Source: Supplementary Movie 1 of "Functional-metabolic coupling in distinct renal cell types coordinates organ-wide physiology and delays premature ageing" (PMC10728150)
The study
The authors use the renal (Malpighian) tubules of adult Drosophila to study how different kidney cell types handle sugars and lipids, combining live imaging of dissected, intact, living tubules with cell-type-specific gene knockdown and fluid secretion assays.

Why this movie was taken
It is part of the basic description of organelles in principal cells, the larger of the two main tubule cell types. No knockdown or drug treatment is mentioned. Green is SKL-GFP, a genetically encoded GFP with a peroxisomal targeting signal, marking peroxisomes (probably driven by CapaR-Gal4; not stated for this movie). Magenta is LipidTox, a dye marking lipid droplets. Confocal z-stacks; the figures use maximum projections. Two panels, each with its own clock: left, a high-magnification view, stacks every 4 min, 0 to 48 min, scale bar 0.3 µm; right, a wider field, stacks every 5 min, 0 to 40 min, scale bar 4 µm. A white arrowhead in the left panel is not explained in the caption.

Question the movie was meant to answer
How do peroxisomes in living principal cells behave over time, in shape and position, relative to the lipid droplets around them?

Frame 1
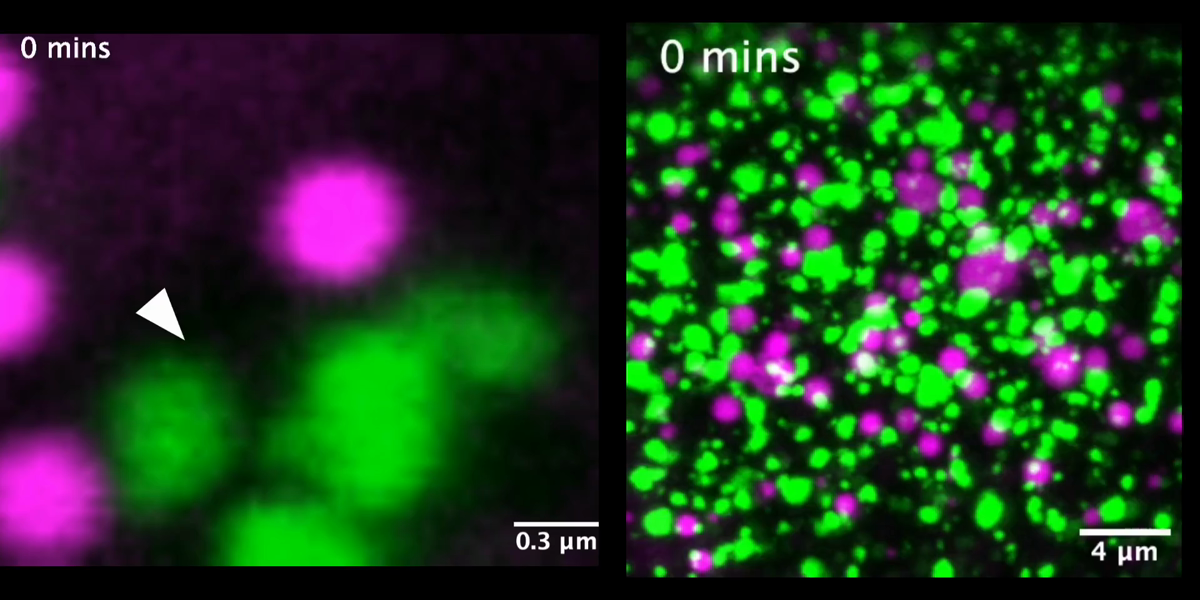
Principal cells of the fly renal tubule drive urine secretion with an apical V-ATPase that energises cation transport, so they need a steady fuel supply. Their peroxisomes import enzymes carrying an SKL tail through the receptor Pex5, and SKL-GFP takes the same route, so it reports import-competent peroxisomes. From other work, these organelles shorten very-long-chain fatty acids, break down peroxide and, in this tissue, oxidise urate. Lipid droplets, marked by LipidTox, store neutral lipid, and in other cells they pass fatty acids to peroxisomes at contact sites. The movie asks whether peroxisomes change shape, move or engage droplets over tens of minutes.

At the start, the cytoplasm is packed with peroxisomes, from tiny puncta to larger irregular bodies that may be single enlarged organelles or clusters. Lipid droplets are fewer, mostly round and scattered among them. Some signals overlap, but if this is a projection, organelles at different depths could coincide, so this does not prove contact. At high magnification, the arrowhead marks a rounded peroxisome, about 0.4 µm across and dimmer than its larger neighbours, perhaps because it holds less GFP or lies out of focus. It sits close to one droplet, but at this resolution a membrane contact cannot be distinguished from proximity. One frame cannot show movement.

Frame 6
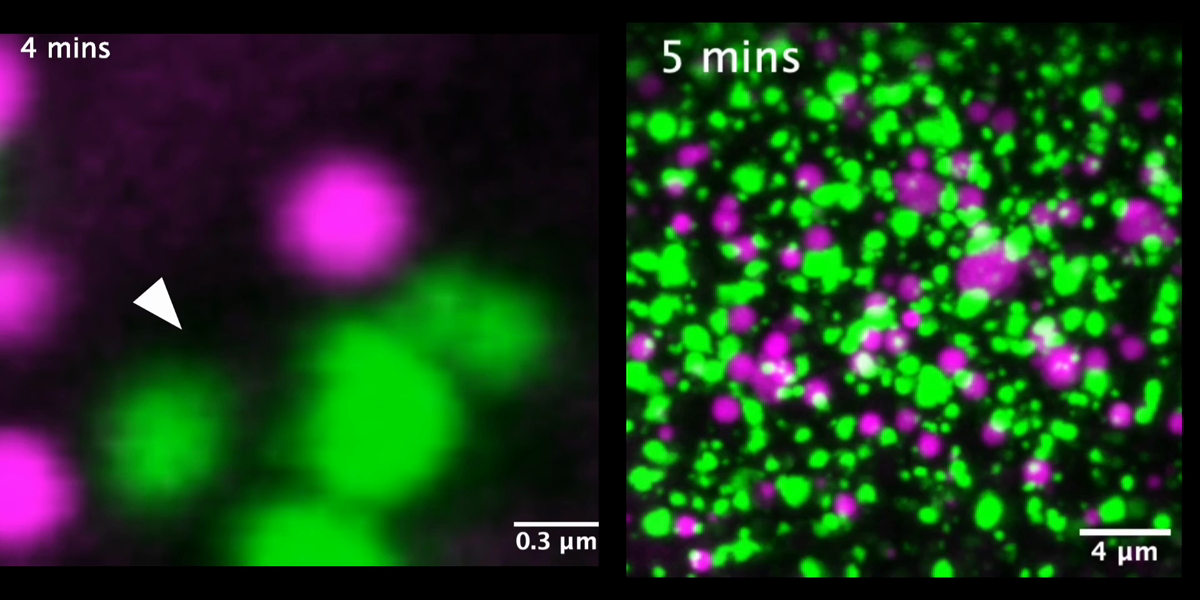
The principal cell keeps its peroxisomes and lipid droplets almost in place over these minutes: in the wide field nearly every organelle can be matched to its starting position, with no obvious fusion, division or long-range travel. In other cells, motors carry peroxisomes at up to about a micrometre per second, so most here are probably tethered or hemmed in by crowded cytoplasm, although brief round trips between stacks would be missed.

At high magnification, the marked peroxisome shifts by less than 0.1 µm and looks slightly more compact. The droplet beside it moves about 0.1 µm away, widening the gap, which argues against a tight, stable tether between the two. The large neighbouring peroxisome becomes rounder, perhaps by turning or membrane relaxation. Several peroxisomes brighten together while one droplet dims, so a small focus shift is likelier than rapid SKL-GFP import and could also explain part of the shape change.

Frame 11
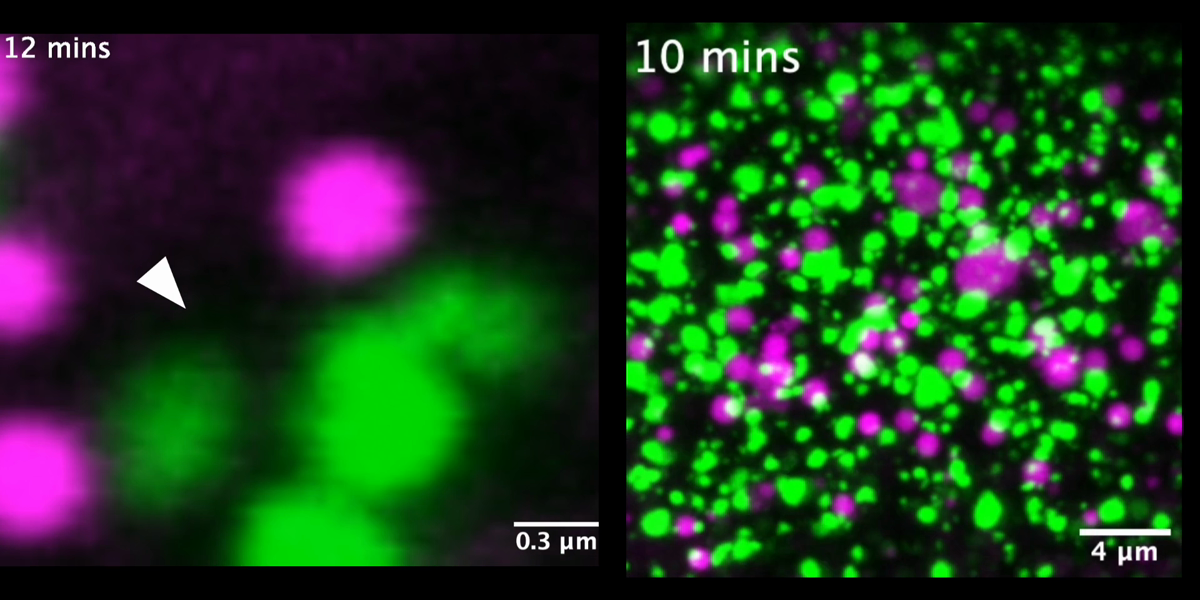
A peroxisome relocates onto a lipid droplet in the wide field. At 5 minutes, a two-lobed peroxisomal body lies just beside a round droplet; by 10 minutes its upper lobe has shifted about 0.8 µm and overlaps the droplet's rim, leaving a smaller round lobe on the lower part. A motor could cover that distance in seconds. The lobe may have split off by fission, or a separate peroxisome packed against the others may have let go; no constriction was caught between stacks. In fasted fat cells, microtubule-dependent movement brings peroxisomes onto droplets to promote lipolysis [PMC6989686], though overlap in projection does not prove contact here. Most other organelles hold their places, so this is a local exception to confinement.

At high magnification, the marked peroxisome dims by 8 minutes and is more diffuse and slightly elongated by 12, while its centre shifts less than 0.1 µm. A smaller neighbour also dims as droplets nearby brighten, the reverse of the previous interval, so movement relative to the focal plane is likely. Photobleaching may add to the SKL-GFP loss. Nothing points to pexophagy, and no constriction is visible.

The droplet beside the marked peroxisome drifts back towards it, partly closing the earlier gap. That suggests local jostling, or a loose tether, rather than directed separation.

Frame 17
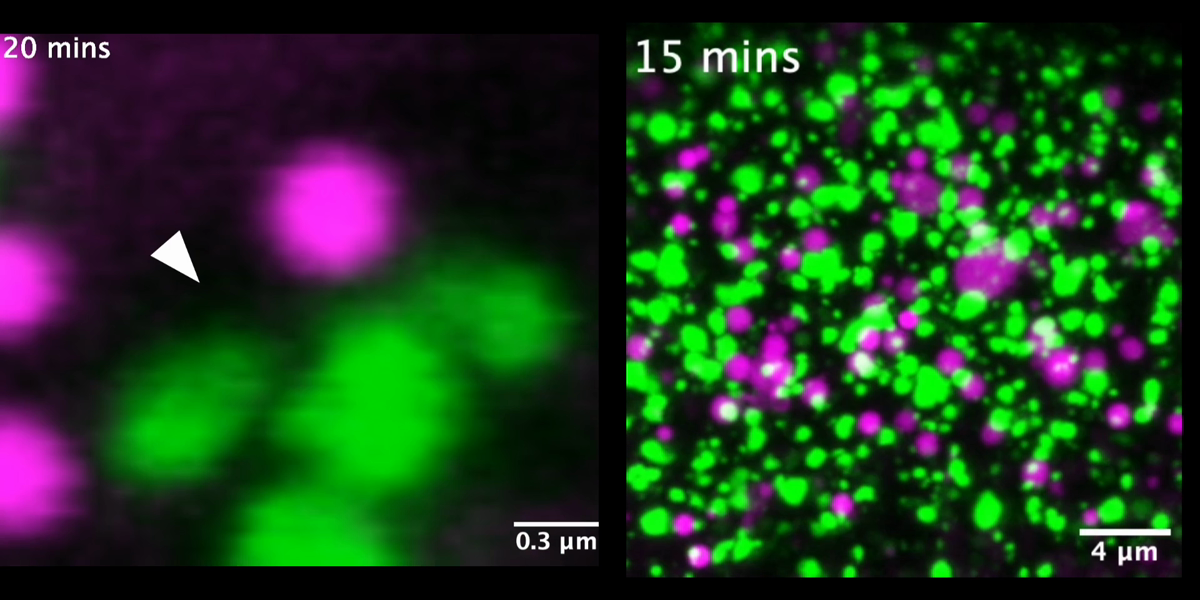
The marked peroxisome changes shape while staying roughly in place. It is fairly compact at 16 minutes, then by 20 minutes stretches obliquely to roughly 0.6 to 0.7 µm, mainly toward its large neighbour. In other cells, Pex11 remodels the membrane into such elongated forms before Drp1-driven division, while motors can also pull on it. Here no constriction or split is visible, and an uneven organelle turning, or a second one entering focus, would look similar.

Its SKL-GFP signal recovers, so bleaching or pexophagy is now an unlikely explanation for the earlier dimming; movement relative to focus fits better.

The brightest part of the smaller peroxisome shifts away from the large one and becomes more distinct, though signal still bridges them, so separation is unproven. The droplets shift only about 0.05 µm and do not follow either peroxisome, giving no sign of coupled movement.

In the wide field, the relocated peroxisome moves about 0.3 µm further, from the droplet's rim to lie over most of its face, and is now a separate round body. Together, it and the two lobes it left behind cover about the same area as the original body, which supports an existing lobe having moved rather than a new peroxisome rising into focus. Other organelles stay in place.

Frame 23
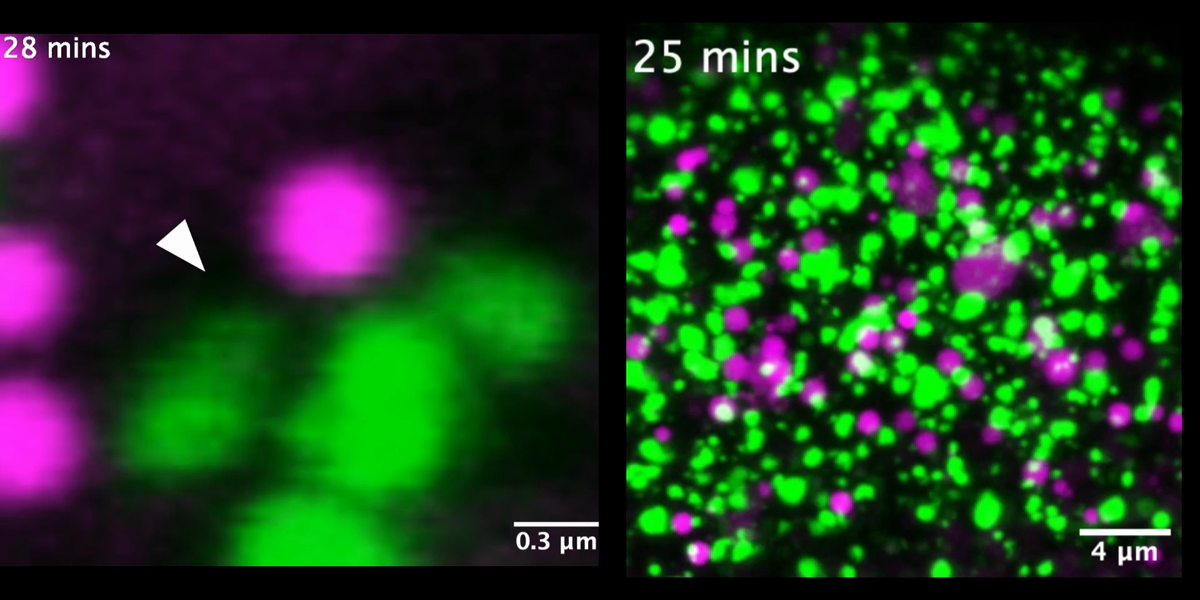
The marked peroxisome stays elongated, at about 0.7 µm, through two more stacks, so the stretch is a lasting shape rather than a momentary blur. By 28 minutes SKL-GFP is concentrated in the lower body, with a fainter lobe toward the droplet on the arrowhead side, which is not the one it lay beside at the start. In other cells, Pex11 extends peroxisomal membrane before the new segment fills with matrix protein, which would give this asymmetry. A tilted organelle or a second peroxisome just out of focus remains possible. No neck or gap has formed, so division is not shown.

That droplet moves only about 0.05 µm, while the peroxisome's end edges toward it. The gap narrows without visible contact, too little to tell attraction from jostling. The droplet first beside the peroxisome shifts about 0.1 µm toward another droplet without merging, so the organelles do not all move together.

In the wide field, the relocated peroxisome stays over its droplet, so that association lasts. Elsewhere, a small droplet leaves the edge of a large, diffuse LipidTox-positive body, travels about 0.4 µm by 25 minutes, and begins to overlap a large peroxisomal cluster. Here the droplet moves, not the peroxisomes. Three such diffuse bodies dim by about 15% or slightly more while some compact droplets keep their signal; lipid loss, dye loss and focus all remain possible.

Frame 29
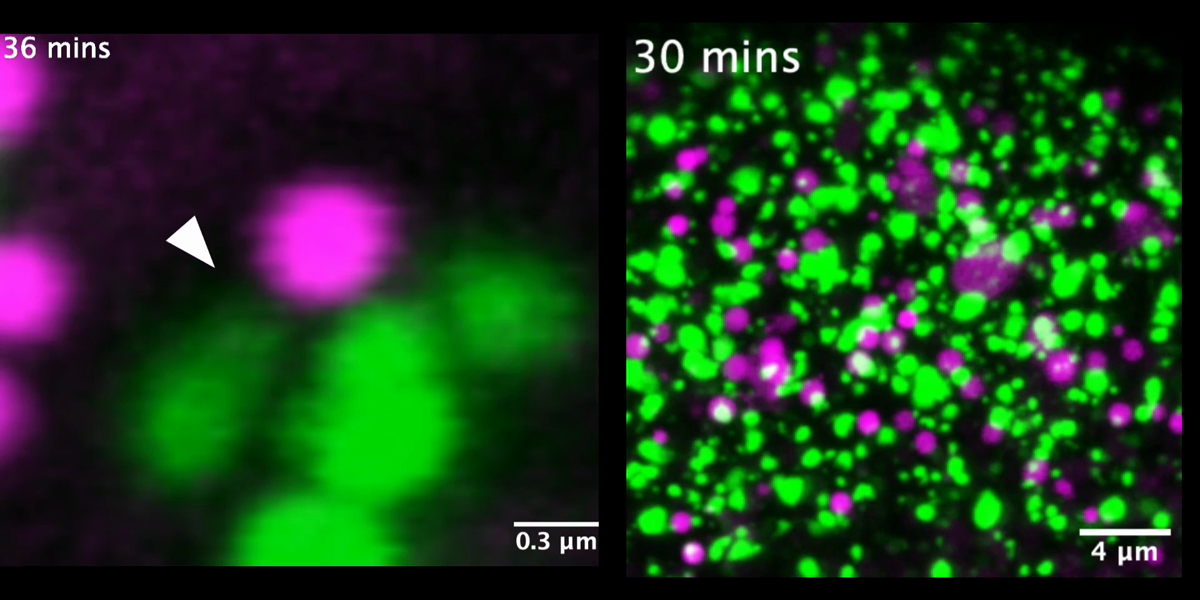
The marked peroxisome remains one elongated body. It looks plumper and more evenly filled at 32 minutes, then by 36 minutes is narrower and steeper, with its faint lobe reaching toward the droplet. SKL-GFP along the near side of that droplet about doubles, partly because the droplet moves closer. SKL-GFP stays concentrated in the lower body, so there is no steady filling of the lobe; growth followed by import, tilting and flexing all remain possible. No neck has formed after about 16 minutes of elongation, so division is still not seen.

The droplet moves about 0.05 µm toward the peroxisomes, and its blurred edge now meets the large neighbour, which has become two-lobed, and nearly meets the marked lobe. This is its closest approach to the marked peroxisome so far, but apposition at this resolution does not show membrane contact or lipid transfer. The droplet that lay beside the marked peroxisome at the start moves away to the edge of the imaged region and dims, probably by leaving the field rather than being consumed.

In the wide field, the peroxisome over its droplet and the droplet touching the cluster keep their places, and other organelles make only small local shifts.

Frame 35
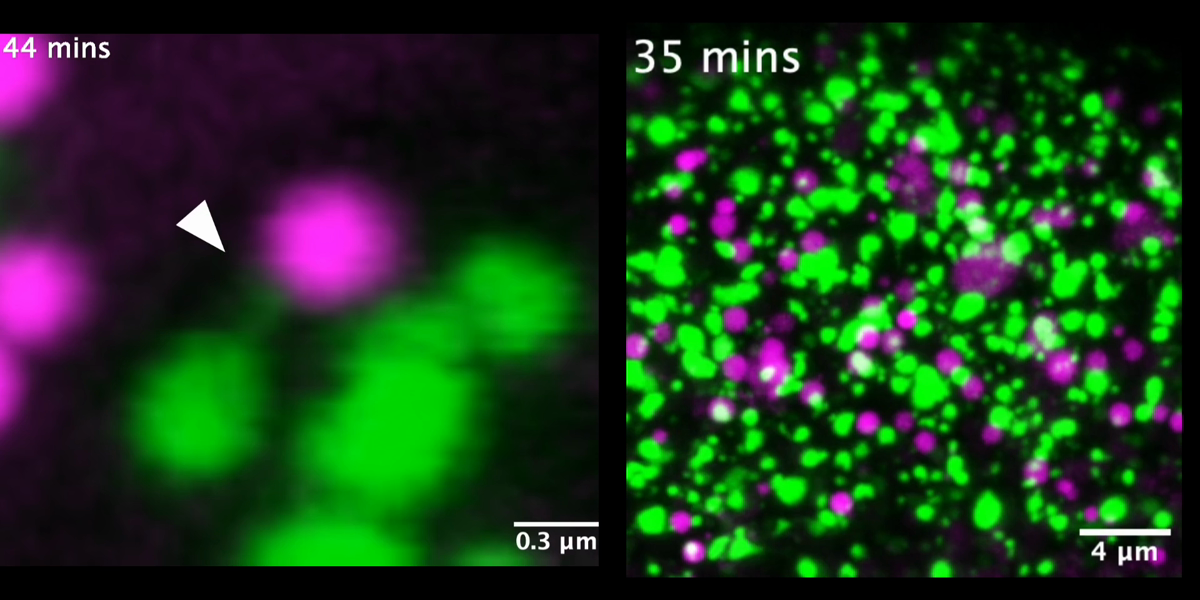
The marked peroxisome reorganises into a rounded body with a thin process reaching the droplet. It is still a stretched body at 40 minutes, its lobe brighter and pressed toward the droplet; by 44 minutes most SKL-GFP lies in a body about 0.45 to 0.5 µm across, with a faint strand of roughly 0.2 µm running to the droplet's edge. SKL-GFP is raised on the side of the droplet facing the peroxisomes, so the strand is not simply green signal from the droplet. Matrix probably drew back while a narrow membrane extension stayed out. Peroxisomes elsewhere send extensions, called pexopodia, into droplets, perhaps enlarging the surface for fatty-acid exchange [PMC8477659]; Pex11 in other cells also makes globule-and-tubule shapes before division. The strand shows neither fission nor lipid transfer, and a separate dim peroxisome could mimic it.

The large neighbour's upper lobe leans away from the droplet toward the smaller peroxisome. Blurred signal already joined those two, so new contact or fusion cannot be claimed. The peroxisomes brighten as the droplet's edge softens, so refocusing contributes. The droplet barely moves, so peroxisomes are doing the rearranging.

In the wide field, the travelling droplet pushes further over the peroxisomal cluster, and SKL-GFP now overlaps about half of it.

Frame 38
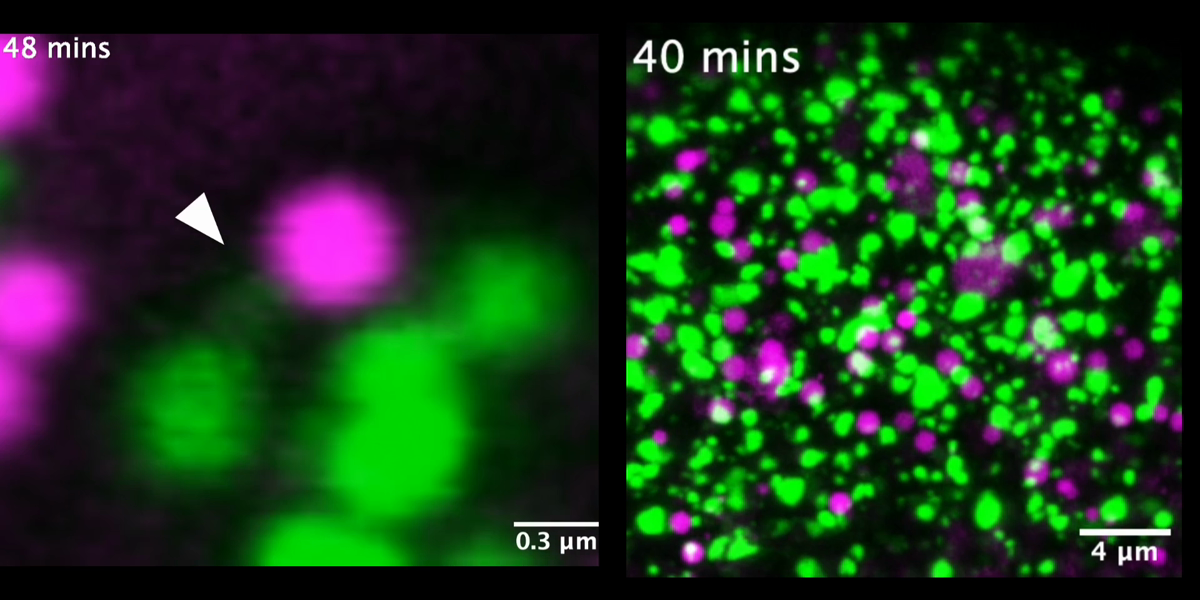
The marked peroxisome keeps its process toward the droplet for a second stack. The process still spans the gap to the droplet's edge but is broader and less sharply bounded. Its SKL-GFP falls by about 15% while the rounded body falls by about 11%, so the two dim nearly together; a small focus shift fits better than retraction, and the droplet sharpens without moving. In other cells, peroxisomes also extend and retract thin protrusions while the body stays put [PMC4740372], so this could be a probing or exchange structure. A second dim peroxisome in the gap remains possible, and SKL-GFP cannot report lipid transfer.

The large neighbour straightens again into an upright two-lobed body, its upper lobe back beneath the droplet, much as at 36 to 40 minutes. That return looks like flexing, or two peroxisomes shifting against each other, rather than progressive Drp1-driven constriction. Blurred signal still joins it to the smaller peroxisome, so neither fusion nor parting is resolved.

In the wide field, the travelling droplet moves about 0.3 µm further into the peroxisomal cluster, and SKL-GFP now overlaps nearly 90% of it, while most organelles hold their places. Principal-cell peroxisomes thus remodel locally and some associate closely with droplets, but division, fusion and lipid transfer remain unproven.

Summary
Principal cells power urine secretion and keep many peroxisomes among their lipid stores. SKL-GFP marks import-competent peroxisomes, which elsewhere shorten very-long-chain fatty acids and handle peroxide. LipidTox marks neutral-lipid droplets, a possible source of those fatty acids. Across the wide field, most peroxisomes and droplets shift by only a few tenths of a micrometre from 0 to 40 minutes, suggesting tethering or crowding, although fast round trips between stacks would be missed. There are clear exceptions. Between 5 and 10 minutes a peroxisomal lobe shifts about 0.8 µm onto a droplet, covers most of its face by 15, and stays to 40. Between 15 and 40 minutes a droplet travels about 0.9 µm from a diffuse lipid body into a peroxisomal cluster.

At high magnification, peroxisomes change shape locally. The marked one is round at 0 minutes, diffuse at 12, elongated from 20 to 40, and rounded again at 44 to 48. Its lobe nears a droplet at 36 to 40 minutes, and a process spans the gap at 44, persisting but broader at 48. Its large neighbour is two-lobed at 36 to 40, leans over at 44 and straightens at 48. Small focus changes probably contribute, and no division, fusion or lipid transfer is demonstrated.

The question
Largely answered for shape and position. Peroxisomes change shape over minutes while mostly staying in place, and a few peroxisomes and droplets come to overlap and remain together. The arrowhead follows the marked organelle's droplet-facing end. The caption calls such structures putative pexapodia, and the process at 44 to 48 minutes fits that reading, though a second dim peroxisome is not excluded. The paper's three-dimensional rendering shows another peroxisome cupping a droplet with two arms, so the form is not unique to this movie. The movie cannot establish membrane contact, lipid exchange, division or how common these changes are. Sizes in the high-magnification panel rest on its scale bar, by which droplets are about 0.45 µm across, against about 1 µm for typical wide-field droplets.

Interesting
First, the marked peroxisome's lobe and process (28 to 48 minutes) could be a membrane extension for lipid exchange. Confidence is moderate that a process is present, because it lasts two stacks and follows an advancing lobe, but low for its function. Membrane-labelled peroxisomes in faster super-resolution stacks, with and without Pex11 knockdown, would test this; electron microscopy could test contact.

Second, large, diffuse LipidTox bodies dim by about a third to a half, mainly from 15 to 40 minutes, while some compact droplets keep their signal. I am fairly sure of the dimming but not the cause: lipid use, dye loss or focus drift. Whole-volume intensity, dye controls and knockdown of the lipase Brummer would separate these.

Third, two peroxisome-droplet pairs form during the movie, one by a peroxisome moving (5 to 15 minutes) and one by a droplet moving (15 to 40 minutes). Confidence is high in the movements and in the lasting overlap of the first pair, but low in contact, because projection can superimpose organelles. Whether the first peroxisome split from a larger one or only left a cluster is open. Single optical sections, faster stacks, microtubule disruption and a split-GFP contact reporter would test this.

